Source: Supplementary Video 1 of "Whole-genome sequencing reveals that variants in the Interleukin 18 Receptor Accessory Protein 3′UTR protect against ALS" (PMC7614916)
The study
The authors look for rare non-coding variants linked to amyotrophic lateral sclerosis (ALS) in whole genomes, and test in human cells what variants in the 3′UTR of IL18RAP, an interleukin-18 receptor subunit gene, do.

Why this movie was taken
It is a coculture assay. Human iPSC-derived lower motor neurons (healthy, non-ALS; "iMNs" on the title card) express GFP from the synapsin promoter (green). They are grown with human iPSC-derived microglia, which have no stated fluorescent label, as do the rat astrocytes used in the motor neuron culture. The microglia carry an ALS-associated C9orf72 repeat expansion. Left panel: microglia with the canonical IL18RAP 3′UTR; right panel: isogenic microglia CRISPR-edited to carry two point variants in it. Which of two isogenic pairs is shown is not stated. Cultures were treated with LPS and IL-18 (each 100 ng/ml) to activate microglia. Incucyte imaging, about daily; the clock at lower right reads days, hours and minutes, ending at 20 d. The movie opens with a title card. Scale bar 200 µm; field 0.88 x 0.65 mm.

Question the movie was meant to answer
How do the number and appearance of GFP-positive motor neurons change over time in each panel, and do the panels differ?

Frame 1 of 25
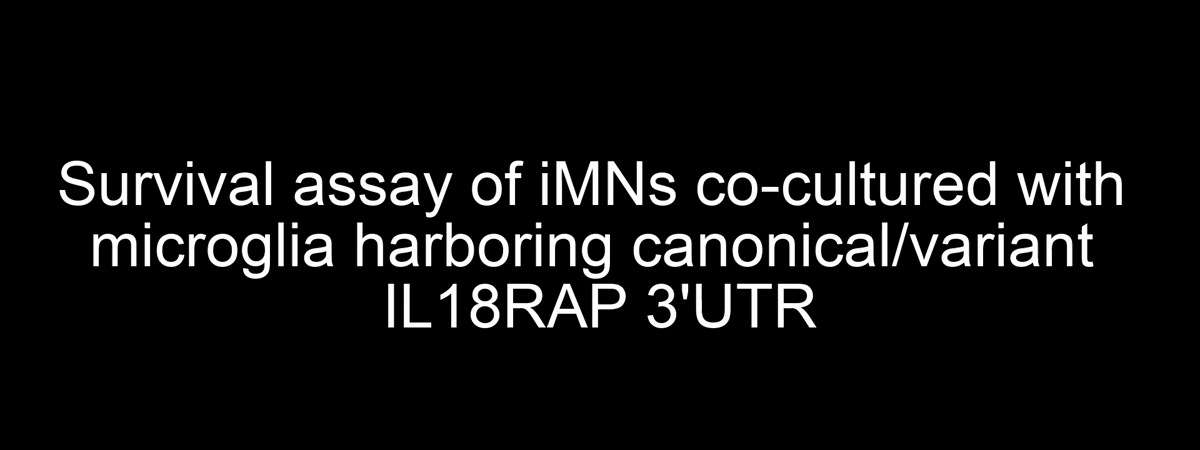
Healthy human motor neurons here share a dish with human microglia and rat astrocytes, and the assay asks whether the microglia's genotype alters how long those neurons live. In microglia, as known from other work, IL-18 binds IL18R1 and recruits IL18RAP; the paired receptors signal through MyD88 to NF-κB, which drives inflammatory genes. LPS reaches the same pathway through TLR4, so the two stimuli together should push the microglia toward releasing cytokines and other factors that can injure neurons. The 3′UTR leaves the receptor protein sequence unchanged but can set how stable the mRNA is and how much is translated, so the two variants could tune the strength of IL-18 signalling up or down. Both microglial lines carry the C9orf72 expansion, which leaves the edited 3′UTR as the intended difference between panels.

Only the neurons report, through synapsin-driven GFP. A lasting loss of a GFP-filled soma and its neurites suggests death, although promoter silencing, detachment or migration out of the field could mimic it; the microglia must be inferred from what happens to the neurons.

The cultures' state is still unknown: this frame is the title card, naming a survival assay, and shows no cells, so the starting neuron number and health await the first image.

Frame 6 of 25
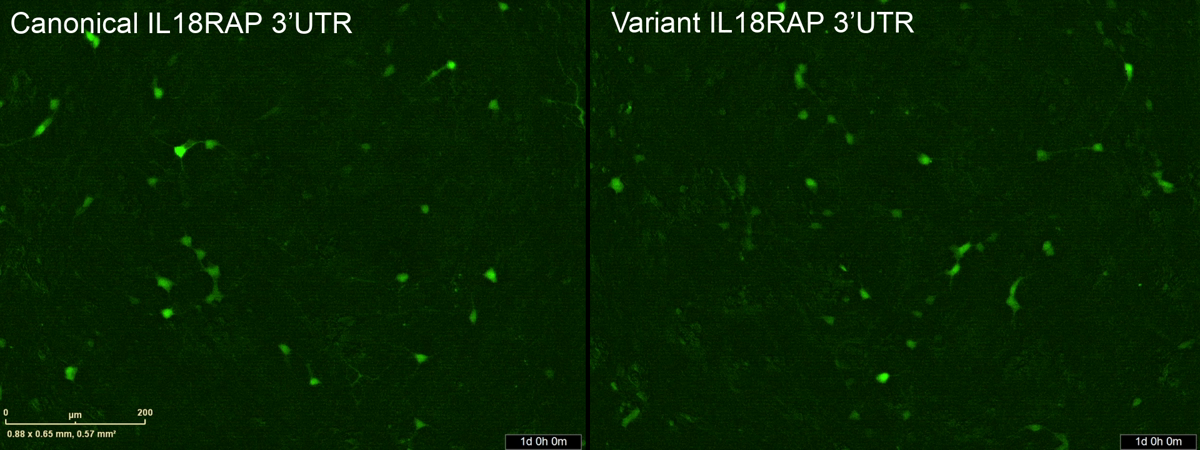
One day on the clock, both cultures hold living motor neurons at similar density, roughly 25 to 35 GFP-positive somata per field, so the microglia of either genotype start against a comparable neuronal population. An intact membrane keeps soluble GFP inside a cell, so the filled, compact or angular somata, some with tapering processes, indicate that most of these neurons are still intact. A few neurites span to neighbouring somata in both panels, and a branched arbor enters at the edge of the canonical field, but most visible processes are short or too thin to resolve.

GFP level varies widely between neurons, probably through differences in reporter dose and synapsin promoter activity, so dimness alone does not mean a cell is dying. Faint specks between somata in both panels could be thin neurites or remnants of neurons already lost. With no earlier cell image, this is a baseline: it shows no clear genotype effect, and microglial activation cannot be seen directly.

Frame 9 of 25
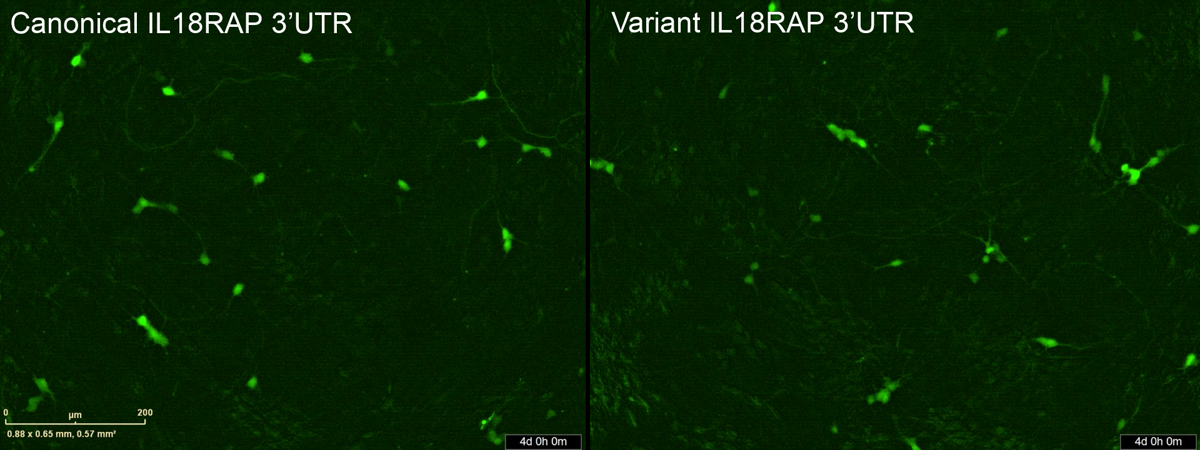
The surviving neurons are extending neurites and drawing their cell bodies together, and GFP-positive bodies thin modestly in both cocultures. By day 4 thin processes run far longer than on day 1: one loops widely across the upper canonical field and others cross the variant field, so many neurons can still sustain outgrowth despite LPS and IL-18. Somata that sat as separate cells joined by short processes now lie in tight pairs or clumps in both panels, probably because neurite tension and adhesion pull them together over the glia.

About 20 to 25 separable bodies remain per panel. Clumping hides some cells and the canonical field shifts between days, so only part of the decline need be death. A very bright canonical neuron, elongated with processes on day 3, is probably still present: once the shift is allowed for, a compact, dimmer soma lies close to its expected place, with a second small body joined to it by a fine process. It may have pulled in its extended shape, or the day 3 outline may have included two touching cells. Neither genotype shows a clear survival advantage yet, so any microglial toxicity is still limited or has not separated the panels.

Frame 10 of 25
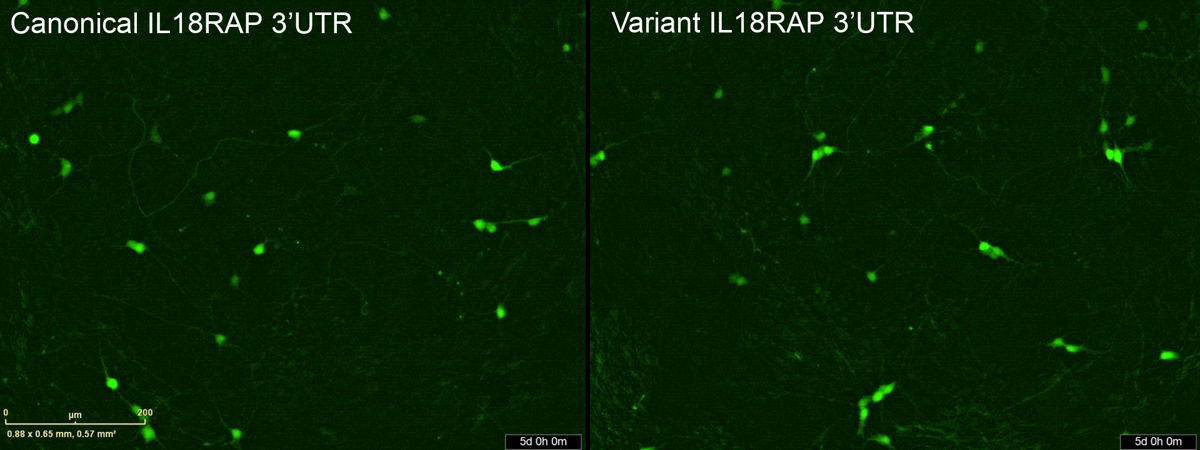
Most motor neurons survive another day with both microglial genotypes, and they go on rearranging rather than collapsing. The canonical field has shifted again. Allowing for that, the long looping neurite persists and now runs nearly straight to a sharp bend, which suggests a process under tension, probably held there by an adhesion. Nearby neurons also keep fine processes, and the linked trio at the far side remains. In the variant culture most clusters and many single neurons can be matched to day 4. One loose cluster near its centre now appears as a compact pair, so somata are still moving.

I count roughly 20 separable bodies with canonical microglia and 25 with variant microglia, too small a gap to call protection given the drift and overlapping cells. One isolated canonical neuron has no clear match, and a few small specks lie near its expected place; death with fragmentation is possible, but it could have moved. Inflammatory stimulation has not yet caused widespread neuronal loss.

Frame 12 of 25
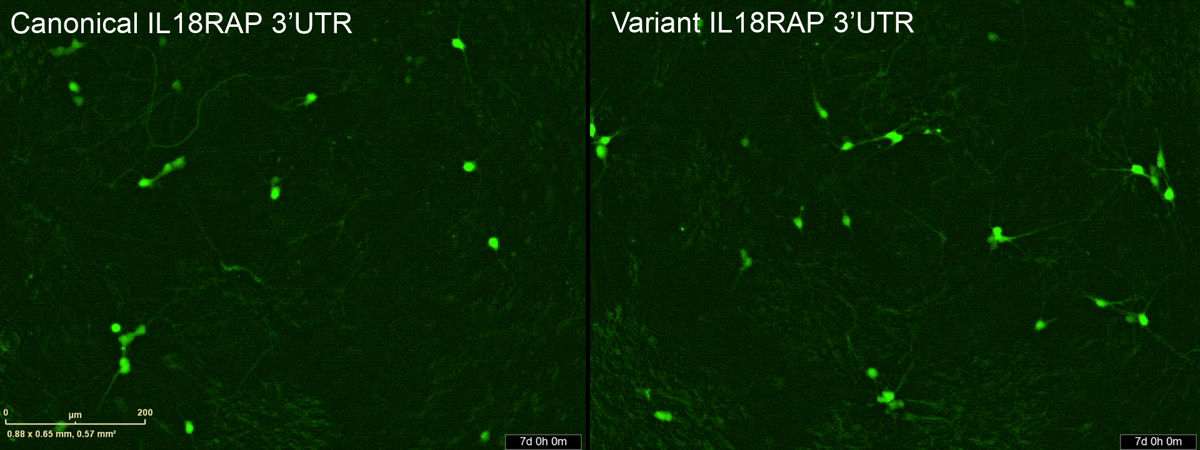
The motor neurons in both cocultures are still alive enough to grow and move, and their networks gain connections. In the variant culture, a long process now links the central cluster toward the cluster at the far side. A neighbouring close pair has separated; one of its likely members extended a process toward a third neuron, and by day 7 that gap is about half as wide. This is consistent with somata being drawn along tensioned neurites, although daily sampling leaves some identities uncertain. Beside the upper chain, a small body that carried its own neurite on days 5 and 6 is reduced to two compact specks by day 7, probably a fragmented cell or process, so variant microglia do not prevent every loss.

In the canonical culture, two separate neurons likewise became linked and then nearly touching. The linked trio has condensed to one visible body, by tight aggregation or loss of members. The long neurite's sharp bend has relaxed into a smooth loop, so any adhesion or tension I proposed there was temporary.

With further field drift, I count roughly 20 separable bodies with canonical microglia and 25 with variant, much as on day 5. Variant neurons show more visible branching, but it is too early to call this microglial protection.

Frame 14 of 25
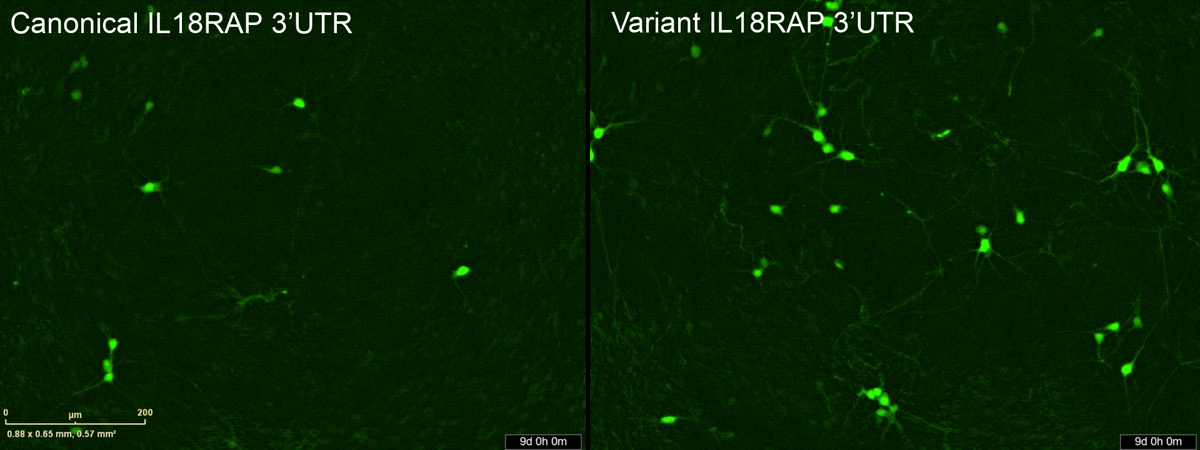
Motor neuron survival now appears to diverge with microglial genotype. With canonical microglia I count roughly 10 to 12 GFP-positive bodies, down from about 20, and most of the loss was already evident on day 8. One neuron became small and round with specks beside it on day 8, then disappeared by day 9, the sequence expected of dying and fragmenting. Other separate neurons vanished without a match, and the long looping neurite is no longer visible. Clumping and drift hide some cells, but this decline spans the field.

Neurons with variant microglia remain numerous, roughly 30 separable bodies, and their neurites branch more widely. The apparent gain must come from clusters loosening and cells entering at the edge or brightening, because motor neurons do not divide. One soma left the central cluster, probably translocating along its long process, so aggregation is reversible.

This fits weaker microglial toxicity, perhaps through damped IL-18–NF-κB signalling, but neither signalling nor microglia are visible, and this is one field per genotype.

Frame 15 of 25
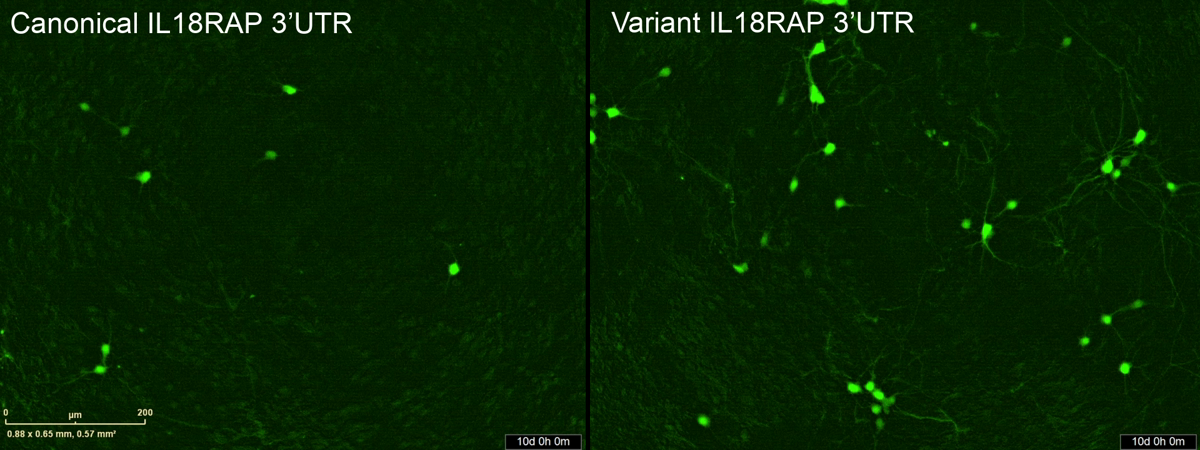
Motor neurons with canonical microglia continue to dwindle, at a similar pace for each remaining neuron as around day 8, while those with variant microglia remain numerous and keep remodelling. About eight or nine canonical bodies remain, a quarter to a third fewer than the day before. Most match day 9 neurons, but the lower chain of three is now a visible pair, and the branched GFP-filled arbor near the centre has faded to faint traces and specks. That fits degeneration of the arbor, though a focus change could contribute. The survivors bear few visible processes.

I still count about 30 separable variant bodies. Their upper chain has reorganised: a bright, closely packed pair now lies along a thick process with another soma beyond it, probably because somata moved along shared neurites. The far cluster has spread and radiates fine neurites.

Variant microglia do not spare every neuron. Near the upper centre, the compact specks first seen on day 7 are still there; they looked drawn out into a short rod on day 9 and are separate pieces again, so this is lingering material from an earlier loss rather than a new death. A small bright body about 200 µm from the central neuron has no clear match. The contrast is thus lower loss, not absence of death, and its microglial cause remains inferred.

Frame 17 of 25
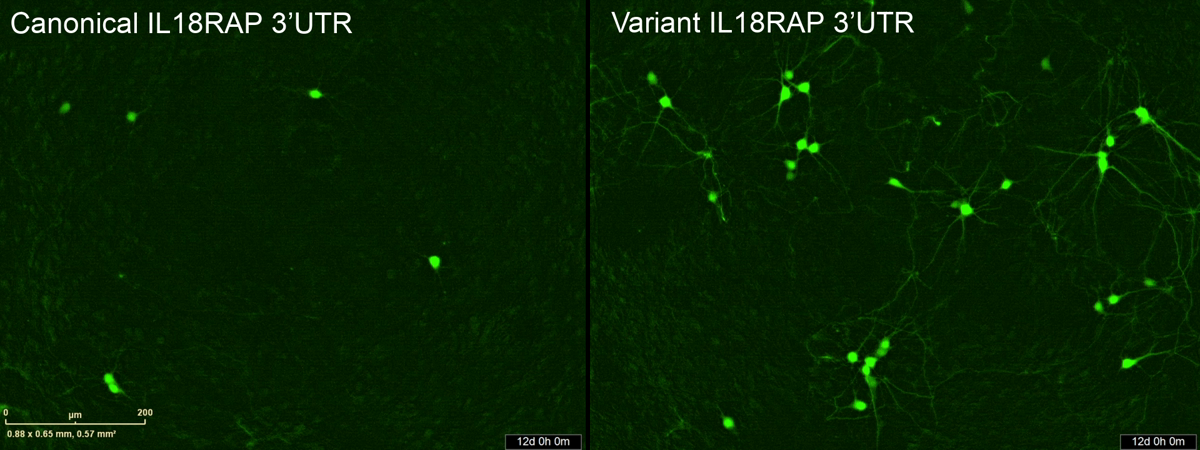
Neurons with variant microglia are now building arbors, while those with canonical microglia keep disappearing one at a time. Canonical bodies fall from eight to about six: one bright neuron is gone by day 11 and another by day 12. No clear fragments mark their sites, so death with clearance or detachment is likely but unproven. The lower pair looked like one body on day 11 but two touching bodies on day 12, so it is not a loss.

About 30 variant bodies persist. The central neuron, with few processes on day 10, now radiates many, and neurites spread from most clusters. A smaller neighbour extends a process toward it and has halved the gap in two steps, strong evidence for soma translocation. Probably lower inflammatory stress lets cytoskeletal growth continue, though higher GFP or better focus could also reveal finer neurites. The presumed fragments near the upper centre persist as a small remnant, so any clearance there is slow.

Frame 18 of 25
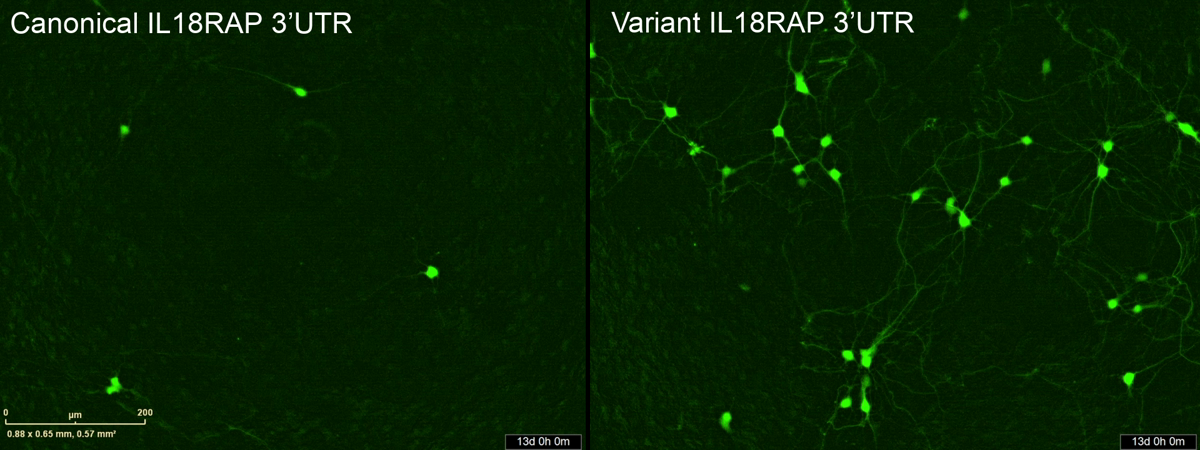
Somata now travel along their own processes while the variant-side network stays dense. On day 12 two bodies were stacked in the far cluster, and the upper one sent a process toward the centre. By day 13 only one remains there, and a new bright body lies roughly 110 µm away along that process's course, strong evidence of translocation rather than birth. The bright pair nearby has likewise moved along its thick process toward the field edge, and the upper clusters have spread into linked single cells. Neurites from the lower cluster now converge into a broad bundle, probably by fasciculation.

About 30 variant bodies persist, though one node in the upper chain has become irregular and lumpy, possible early fragmentation.

With canonical microglia, the dim neuron has no match, leaving about five bodies. One survivor displays long processes on both sides, so the remaining neurons can still maintain neurites, and perhaps extend them; individual vulnerability or local exposure to microglial factors probably differs.

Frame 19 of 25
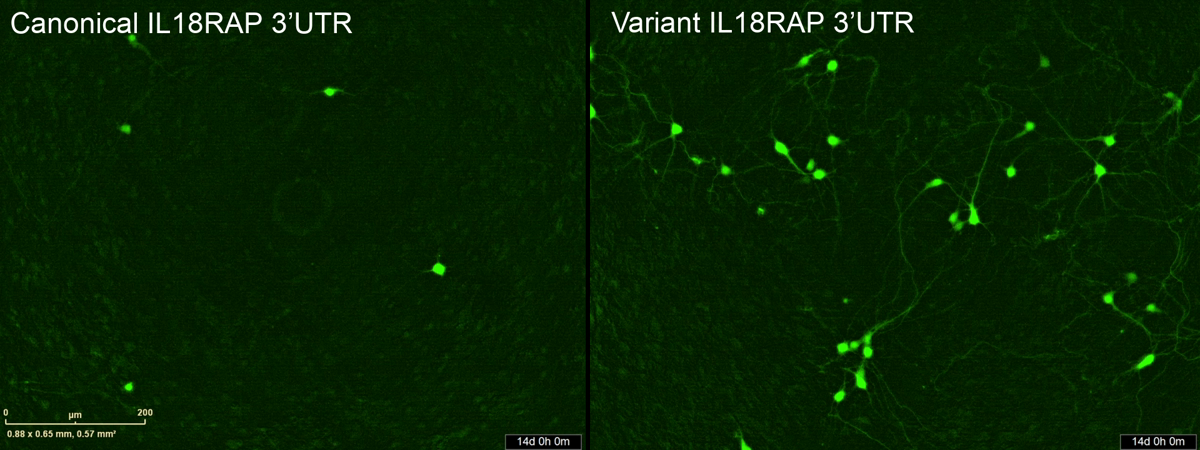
Variant-side neurons are trading radial arbors for fewer, thicker processes, while the number of somata holds at about 30. The central neuron has lost most of the fine neurites that spread below it and now tapers into one stout upward process. The lower cluster also shows fewer fine branches but keeps its broad bundle. Retraction with cytoskeletal consolidation into a main process would explain this, although early degeneration or poorer focus could also thin the network. Near the far edge, a soma has stretched along a thick process toward its neighbours, consistent with continuing translocation.

Not every variant neuron looks stable: the very bright body at that edge is gone, by death or exit. The lumpy node in the upper chain is now smaller and more compact, so its fragmentation is unconfirmed.

Canonical survivors still number about five, but only because a neuron enters at the upper edge. Field drift is under 10 µm, and this cell already had a process pointing inward on day 13, so its soma probably moved some 70 µm along its own process. The lower pair is now one small body, suggesting loss or tight aggregation. The two-process neuron has shifted roughly 45 µm, more than its neighbours, so it too can probably translocate; its visible processes have shortened from over 100 to about 35 µm, by retraction or poorer focus.

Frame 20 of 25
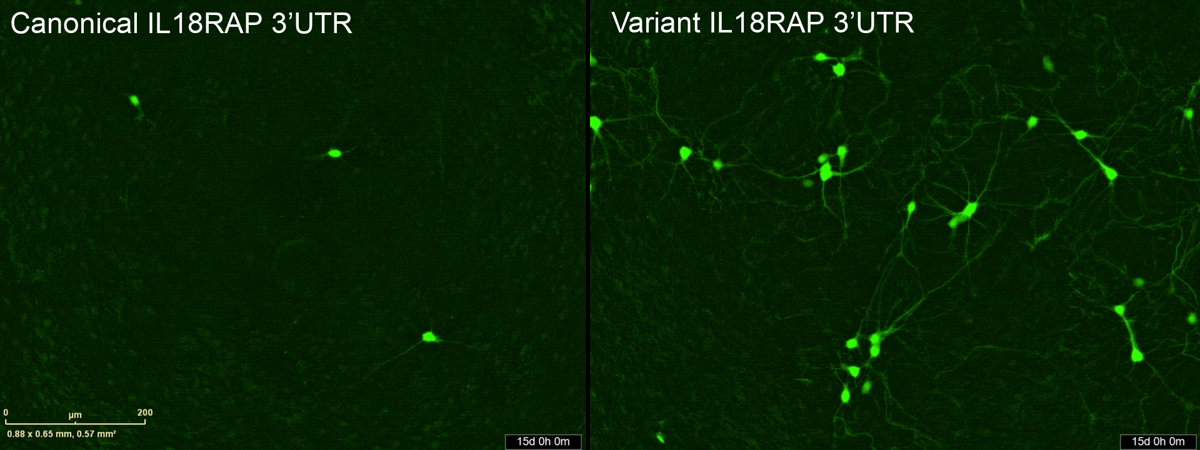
Motor neurons with canonical microglia are now nearly absent, while variant-side neurons continue to relocate and branch. Canonical bodies fall from five to three, but the field shifts about 95 µm, which would put the lowest neuron at or beyond the edge. Only the dim neuron below the upper one is a likely real loss; a faint, small remnant lies near its expected place. The two-process neuron keeps only short processes, whereas the lower survivor, whose neurites were short or faint on day 14, now shows thin ones reaching roughly 90 to 115 µm on either side. Even the last neurons can therefore maintain or extend neurites.

About 28 variant bodies remain, little changed given the clumping. The spindle-shaped neuron beside the central cell has moved roughly 50 µm toward the lower cluster, along the course of the process it already extended that way, further evidence of somal translocation. Another has probably been drawn along its thick process into the trio nearby, where one large body now sits. One separate neuron near the central cell has no clear match, and the lumpy node of the upper chain is no longer distinct, so it was either cleared or absorbed among its neighbours.

The central neuron again radiates many neurites, so the lasting consolidation I proposed on day 14 looks wrong; the thinning was transient remodelling or poorer focus. That continued growth fits lower microglial toxicity, still inferred.

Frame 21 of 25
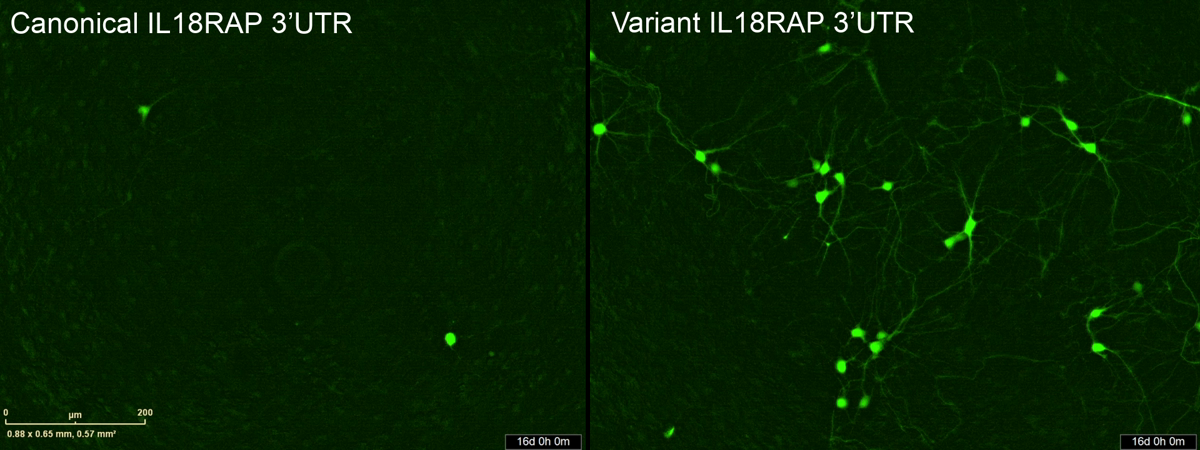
The last canonical-side motor neurons are failing, while variant-side neurons keep shortening and reshaping the links between them. Only two canonical bodies remain by day 16. The neuron between the other two, the one with two processes on days 13 to 15, has lost its soma and left only a faint, lumpy thread near its place, consistent with death and a degenerating neurite. The lower survivor, which held long neurites on day 15, has rounded up: its longest neurite is no longer visible, a short stub and one faint process remain, and a small speck lies nearby. This is consistent with retraction or degeneration before death, though poorer focus could hide thin processes. The upper survivor still shows a fine process.

About 26 or 27 variant bodies persist, within counting error of day 15. In the linked upper pair near the far edge, the somata have drawn from roughly 70 to 40 µm apart, with a long process trailing behind one, strong evidence of translocation. The lower pair has also closed up; its thick, straight link now bows, so tension has probably relaxed. The spindle cell's apparent match has moved away from the lower cluster, so its day 15 movement was not sustained migration.

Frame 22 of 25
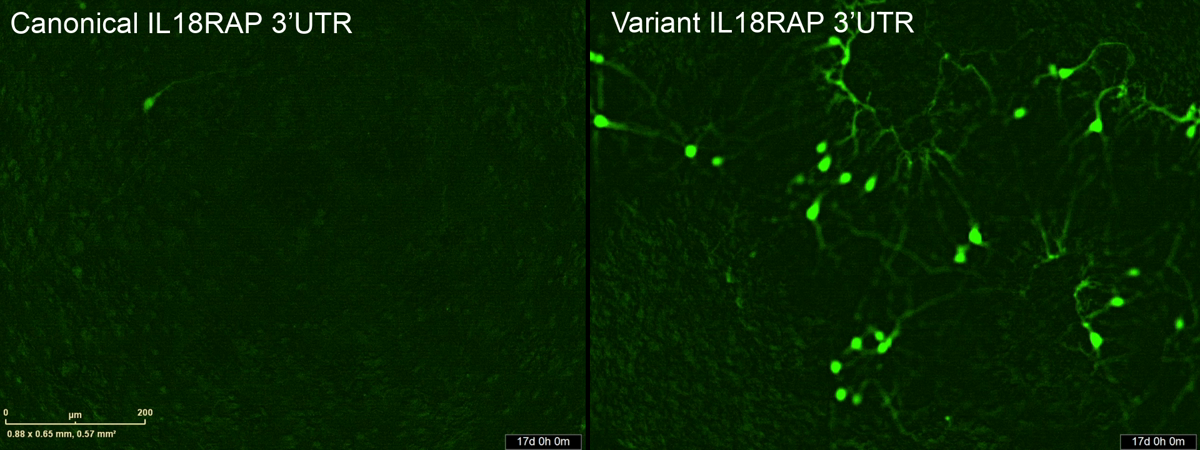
The variant-side somata persist, about 28 bodies, but most of their network lies out of the focal plane today. Even the faint glial texture away from neurons coarsens, which it does not do on neighbouring days or in the canonical panel, so the apparent loss of the fine mesh cannot be read as retraction. Thick, kinked processes with short tufts and curled tangles stand out instead, most clearly near the upper centre and the far edge, and some of these are sharp while others are blurred. The layer is therefore probably uneven in height, perhaps because the glia beneath contracted or partly lifted and let some neurites slacken and curl. Early neurite degeneration is possible, but there is no matching wave of soma loss. The upper linked pair has reopened from roughly 40 to 85 µm, so its day 16 approach did not last.

With canonical microglia, one neuron remains. The cell that had rounded up is gone without clear fragments, which strengthens the reading that it was dying. The lone survivor still holds a process over 100 µm long, although its GFP is dimmer than on day 16.

